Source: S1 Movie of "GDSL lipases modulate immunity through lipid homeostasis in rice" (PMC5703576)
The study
The authors change the expression of the two lipase genes in rice (variety Taipei 309) by overexpression and RNAi, and test the effects on leaf lipids and on resistance to bacterial blight and rice blast. They also examine where the two proteins are found in the cell.

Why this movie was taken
It is part of the description of where OsGLIP1 is located. Root cells of stable transgenic rice plants express OsGLIP1 fused to GFP under the maize Ubiquitin1 promoter, and were imaged live by confocal microscopy. Green is OsGLIP1-GFP; there is no second marker for membranes, walls or organelles. One panel, 60 frames, 267 by 267 pixels, with no printed clock, labels or scale bar. The frame interval, total duration and scale are not stated. No drug or plasmolysis treatment is mentioned for this movie.

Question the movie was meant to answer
How is the OsGLIP1-GFP signal distributed in root cells, and what do the labelled structures do over time, if anything?

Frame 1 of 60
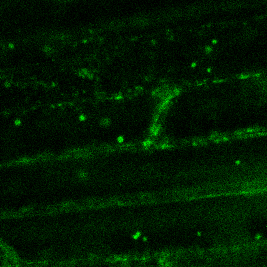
These are long, vacuolated rice root cells lying side by side in files, and OsGLIP1-GFP marks the thin living layer that each vacuole presses against its wall. GDSL lipases hydrolyse ester bonds in lipids, so where OsGLIP1 sits suggests which lipid stores or membranes it could reach. The fusion is driven by the Ubiquitin1 promoter, so its brightness reflects forced expression rather than native levels.

OsGLIP1-GFP lies in two kinds of place. It follows the long cell borders as uneven, partly doubled bands, as expected if two neighbouring cells each hold a cortical layer against a shared wall. It is also strong along an oblique bridge between two long borders, probably the end wall where two cells of one file meet, with cytoplasm gathered there; a thick transvacuolar strand is the alternative. The patchy texture would suit ER, but plasma membrane or wall cannot be excluded without a marker. The protein also concentrates in compact round bodies over the otherwise dark cell interiors, possibly lipid droplets or other small organelles in thin cytoplasm around the vacuole. The fainter, broader ones may lie out of focus.

In plant cells, actin and myosin normally drive such organelles by streaming. One frame cannot show movement, so the test is whether these bodies travel while the borders hold still.

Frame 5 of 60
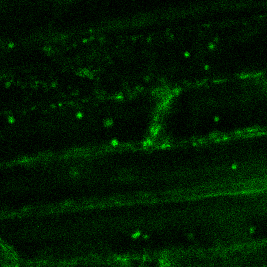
The bright OsGLIP1-GFP bodies are separate, mobile compartments, while the peripheral pool stays in place. The long borders, the oblique bridge and the patches on them hold position, so the bodies' travel is not drift of the root. Within one cell, neighbours move independently: one drifts away from the bridge and comes to lie against the cortical layer, another moves along the cell and then pauses, and two more wander back and forth. In other cells some bodies shift farther, while a close pair barely moves.

These short, uncoordinated steps argue against fast bulk streaming, which I had offered as the likely driver. Slow or intermittent actin-myosin transport could produce them, but so could Brownian motion of bodies in thin cytoplasm or, less expectedly, in the vacuole lumen. A body newly seen beyond the bridge, and others that fade, probably crossed the focal plane; nothing shows new formation or fusion. Mobility fits lipid droplets but does not identify them.

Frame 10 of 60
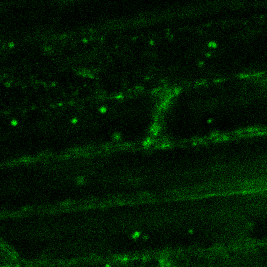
The OsGLIP1-GFP bodies keep wandering in three dimensions, largely without lasting attachment to the cortex. In the cell beside the bridge, the body that had come to lie against the cortical layer has now lifted off and blurred, so that contact was not stable docking. Its blurred neighbour sharpened as it crossed from mid-cell toward the opposite border. In the cell below, one body reversed course, dimmed stepwise and vanished, more consistent with leaving the focal plane than with breakdown.

In the upper cell two bodies came together and briefly looked like one, but now show two lobes. This is close contact, perhaps only overlap in depth, not demonstrated fusion.

Meanwhile the small spots and patches within the peripheral layer barely moved. That contrast, and the bodies' reversals and sideways travel across the cell, favour diffusion in a fluid space, making the vacuole lumen more plausible than I suggested. Intermittent actin-based transport along strands remains possible, and a tonoplast marker would help decide.

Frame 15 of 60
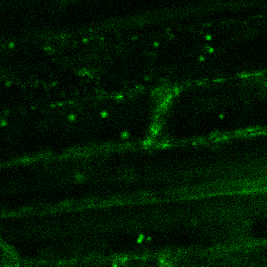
The OsGLIP1-GFP bodies behave as separate particles, and in the upper cell contact does not lead to fusion: the two-lobed pair splits and its members move apart as two distinct bodies. In the lowest cell another doublet stays together but turns repeatedly, its axis swinging from along the cell to across it. These two bodies probably adhere or share a tether, and such tumbling suits a cluster free to rotate in fluid better than cargo held on a taut actin track.

In the cell beside the bridge, one body moves toward the bridge while another moves away, so no single current carries them. Several sharpen or blur on the way, including one in the cell below that briefly appears and is lost, consistent with movement in depth. All this strengthens diffusion as the explanation, although weak local cytoplasmic flow remains possible and the vacuole lumen is unproven.

The bridge and borders still hold their pattern, and a few bodies in the upper cell hardly move, perhaps because they are confined in cortical cytoplasm.

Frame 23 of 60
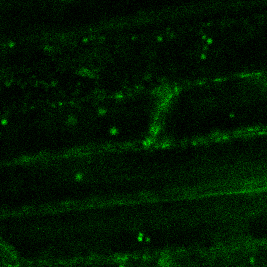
The OsGLIP1-GFP bodies keep exchanging neighbours without merging. In the upper cell a loose group of three clear bodies becomes four, most likely because the faint body already lying beside them sharpens back into focus, not because a new one forms; the members rearrange and remain separate. In other plant cells, surface proteins such as oleosins stop lipid droplets from coalescing (PMC4126676). A similar coat could explain this, but vesicles or other organelles that merely touch would look the same.

Beside the bridge, two bodies first drift away from it, so a weak shared flow may contribute locally. One then blurs and turns back while the other continues, and a third fades almost in place. In the cell below, a blurred body abruptly sharpens, probably by entering the focal plane rather than by gaining OsGLIP1. The doublet in the lowest cell swings toward the cell's long axis and back across it, with a fainter companion still close by, as expected if all three adhere or share a confined space.

The peripheral OsGLIP1 pattern holds, and no exchange between it and the bodies is visible.

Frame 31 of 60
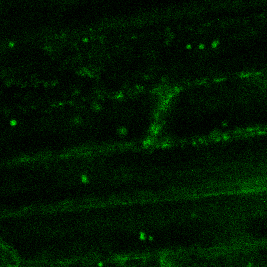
The freely moving OsGLIP1-GFP bodies are still not held in any fixed arrangement. In the upper cell the group set across the cell opens through a triangle into a spaced row along it. Three bodies remain distinct, and the elongated end one may hide the fourth, so this is not evidence of fusion.

Beside the bridge, three bodies at different positions shift a similar small distance toward it, opposite to the earlier drift, while a fourth ends slightly the other way. A weak, reversing flow could add to diffusion, but steady streaming fits poorly. Beyond the bridge, a body reaches the lower cortical layer and then backs off, again contact without stable docking.

Two upper-cell bodies do not move beyond measurement error, while the wanderers' steps are about tenfold larger. This suggests two physical situations, probably anchoring in the cortical layer versus freedom in fluid, perhaps the vacuole lumen. The triplet in the lowest cell stays together. The peripheral OsGLIP1 pool keeps its pattern but is clearly dimmer than at the start, most simply from photobleaching, whereas the two fixed bodies have kept their brightness.

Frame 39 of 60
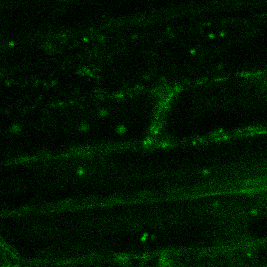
The upper cell's OsGLIP1-GFP bodies have not fused: the elongated end body soon resolves into two, so the row had held four bodies all along. The four then spread out. One blurs and sharpens again, while another heads toward the lower border and fades to a trace, most simply by leaving the focal plane.

Beside the bridge, three bodies shift obliquely toward the bridge and the lower border, but the one nearest the bridge moves away and returns. Flow, if present, is therefore local and weak, and diffusion probably still dominates. Beyond the bridge, the body that had backed off returns to the cortical layer, so contact recurs; whether it adheres is unclear.

In the two cells below, bodies come into view and others fade, without evidence of synthesis or breakdown. The triplet stays together while its brighter pair tilts, supporting adhesion or shared confinement. The two fixed bodies have not moved or faded, and the peripheral pool keeps its pattern while continuing to dim gradually.

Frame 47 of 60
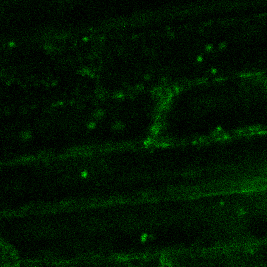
The fourth OsGLIP1-GFP body in the upper cell was not lost: the trace near the lower border sharpens and brightens again, supporting a temporary excursion in depth rather than breakdown. All four bodies there then end closer to that border, with the two farthest from it moving most, while the near-fixed bodies in the same cell stay put. This shared shift makes a weak local flow more credible, though four particles cannot exclude chance diffusion.

No flow is common to the whole cell beside the bridge. The body nearest the bridge drifts away and blurs as the most distant one moves toward it; another blurs and then sharpens. In the cell below, one body persists while its distant neighbour abruptly disappears, probably from the focal plane.

Beyond the bridge, the body that had returned to the cortical layer remains there, so this contact is longer-lived, perhaps weak adhesion. The triplet still holds together as its bright pair tilts, and the peripheral OsGLIP1 pattern is unchanged.

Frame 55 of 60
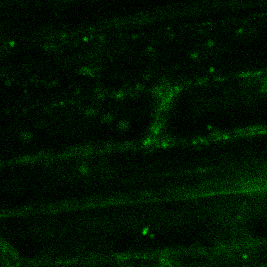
The shared drift of OsGLIP1-GFP bodies in the upper cell did not persist, which weakens the case for a flow there. The body farthest along the cell breaks away toward the opposite border while its three former neighbours make only small excursions. The two near-fixed bodies still do not move.

Beyond the bridge, the body resting on the cortical layer lifts off and then shifts toward the bridge. Its longer contact was therefore reversible, giving no sign of delivery to the peripheral pool.

Beside the bridge, two bodies briefly overlap and then separate; with a third they form a spaced, blurred oblique row, again contact without coalescence. In the cell below, a bright body blurs abruptly but remains traceable, supporting movement in depth rather than loss of OsGLIP1.

The lowest cell's bright pair swings toward the cell's long axis and partly back while its companion becomes clearer and stays close. The cluster also shifts as a unit, favouring adhesion over a shared confined space. The peripheral pattern is unchanged.

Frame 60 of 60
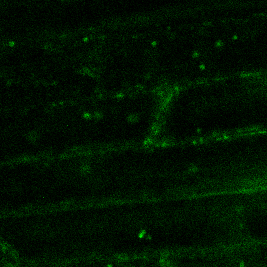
To the end, OsGLIP1-GFP bodies behave as separate particles wandering through three dimensions, while the peripheral pool stays in place. In the upper cell, the body that broke away drifts back, while two former neighbours move in opposite directions along the cell. Another body nearer the bridge sharpens and then nearly pauses, though the two fixed bodies remain in place. Beside the bridge, two bodies converge into a close pair as a third travels toward the bridge and blurs. These opposed paths again favour diffusion over a shared current.

Beyond the bridge, one body skirts the cortical layer without settling. The lowest cell's bright pair tilts and shifts slightly with its companion, supporting adhesion.

Overall, the bridge and the patchy borders have lost up to about half of their signal, probably by photobleaching, while the triplet lost less and the two fixed bodies almost none. The movie supports two OsGLIP1 pools, peripheral and in mostly mobile bodies, with no visible fusion or exchange. A later study used OsGLIP1-CFP as a reference for lipid droplets and ER (PMC8490726), which fits; a lipid dye and ER and tonoplast markers would be needed to show it here.

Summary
OsGLIP1-GFP occupies two pools in these long, probably vacuolated rice root cells. One lies in or against the thin peripheral layer and the oblique bridge, probably an end wall; the other is in compact bodies over the cell interiors. GDSL lipases hydrolyse lipid esters, so either pool could place the enzyme near substrate, but lipid breakdown is not visible here.

The peripheral pattern holds its position from frame 1 to 60 but fades, by about half at the bridge, probably from photobleaching. Most bodies wander, reverse, and blur or sharpen as they change depth. In the upper cell, two touch at frames 9–10 and are apart by frame 11; four bodies form a row at frame 31, then disperse and remain countable at frame 60. Beyond the bridge, one body rests on the cortical layer from about frame 39 to 51 and is clear of it at frame 52. A triplet in the lowest cell stays together, and two upper-cell bodies do not measurably move. The tracked wanderers' successive steps are nearly uncorrelated, similar along and across the cell, and mostly unrelated between neighbours. This favours diffusion over steady streaming, with weak local flow possible. No frame interval is given, so speeds are unknown.

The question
The movie answers this partly. Distribution is clear at the level of two pools: patchy cell borders plus discrete bodies (frame 1, retained at frame 60). Behaviour is also fairly clear: most bodies move independently, with no demonstrated fusion, formation, breakdown or exchange with the periphery. Frames 10, 31, 47 and 60 show the upper-cell bodies rearranging, and frames 39 to 52 span a reversible contact with the cortical layer.

Compartment identity is not resolved here. Round, mobile bodies fit lipid droplets and the patchy periphery fits ER, and a later study used OsGLIP1-CFP as a reference for both (PMC8490726). Without markers, vesicles, other organelles, plasma membrane or wall remain possible. Strong Ubiquitin1-driven expression may also alter the distribution.

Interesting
First, the wandering bodies may be inside the vacuole. They cross cell interiors as diffusing particles, whereas lipid bodies in Arabidopsis roots often travel directionally on actin, with others showing Brownian movement (PMC7073070). Lipid droplets do enter the central vacuole in Arabidopsis seedlings (PMC10663143), so delivery by lipophagy is possible here. Confidence is low to moderate. A tonoplast marker with fast 3D tracking would test location, and autophagy mutants would test delivery.

Second, the two pools fade differently. The bridge loses about half its signal and the triplet about a quarter, while the two fixed bodies lose almost none. Rapid mixing between the pools would tend to even this out, so exchange may be slow; alternatively the fixed bodies may be autofluorescent or shield their GFP. The difference is clear, its cause is not. Selective bleaching and untransformed roots would test it. The periphery's stable pattern could be persistent ER, known in other plant cells beside remodelling ER (PMC4033215), or plasma membrane or wall.

Third, bodies meet without merging, yet the lowest-cell triplet tilts and shifts together. Surface proteins could prevent coalescence, as oleosins do on lipid droplets (PMC4126676), while tethers hold some bodies together. Persistence is well supported; tethering is moderately likely. Correlative electron microscopy could show contacts, and a lipid dye with loss of coat proteins could test coalescence.

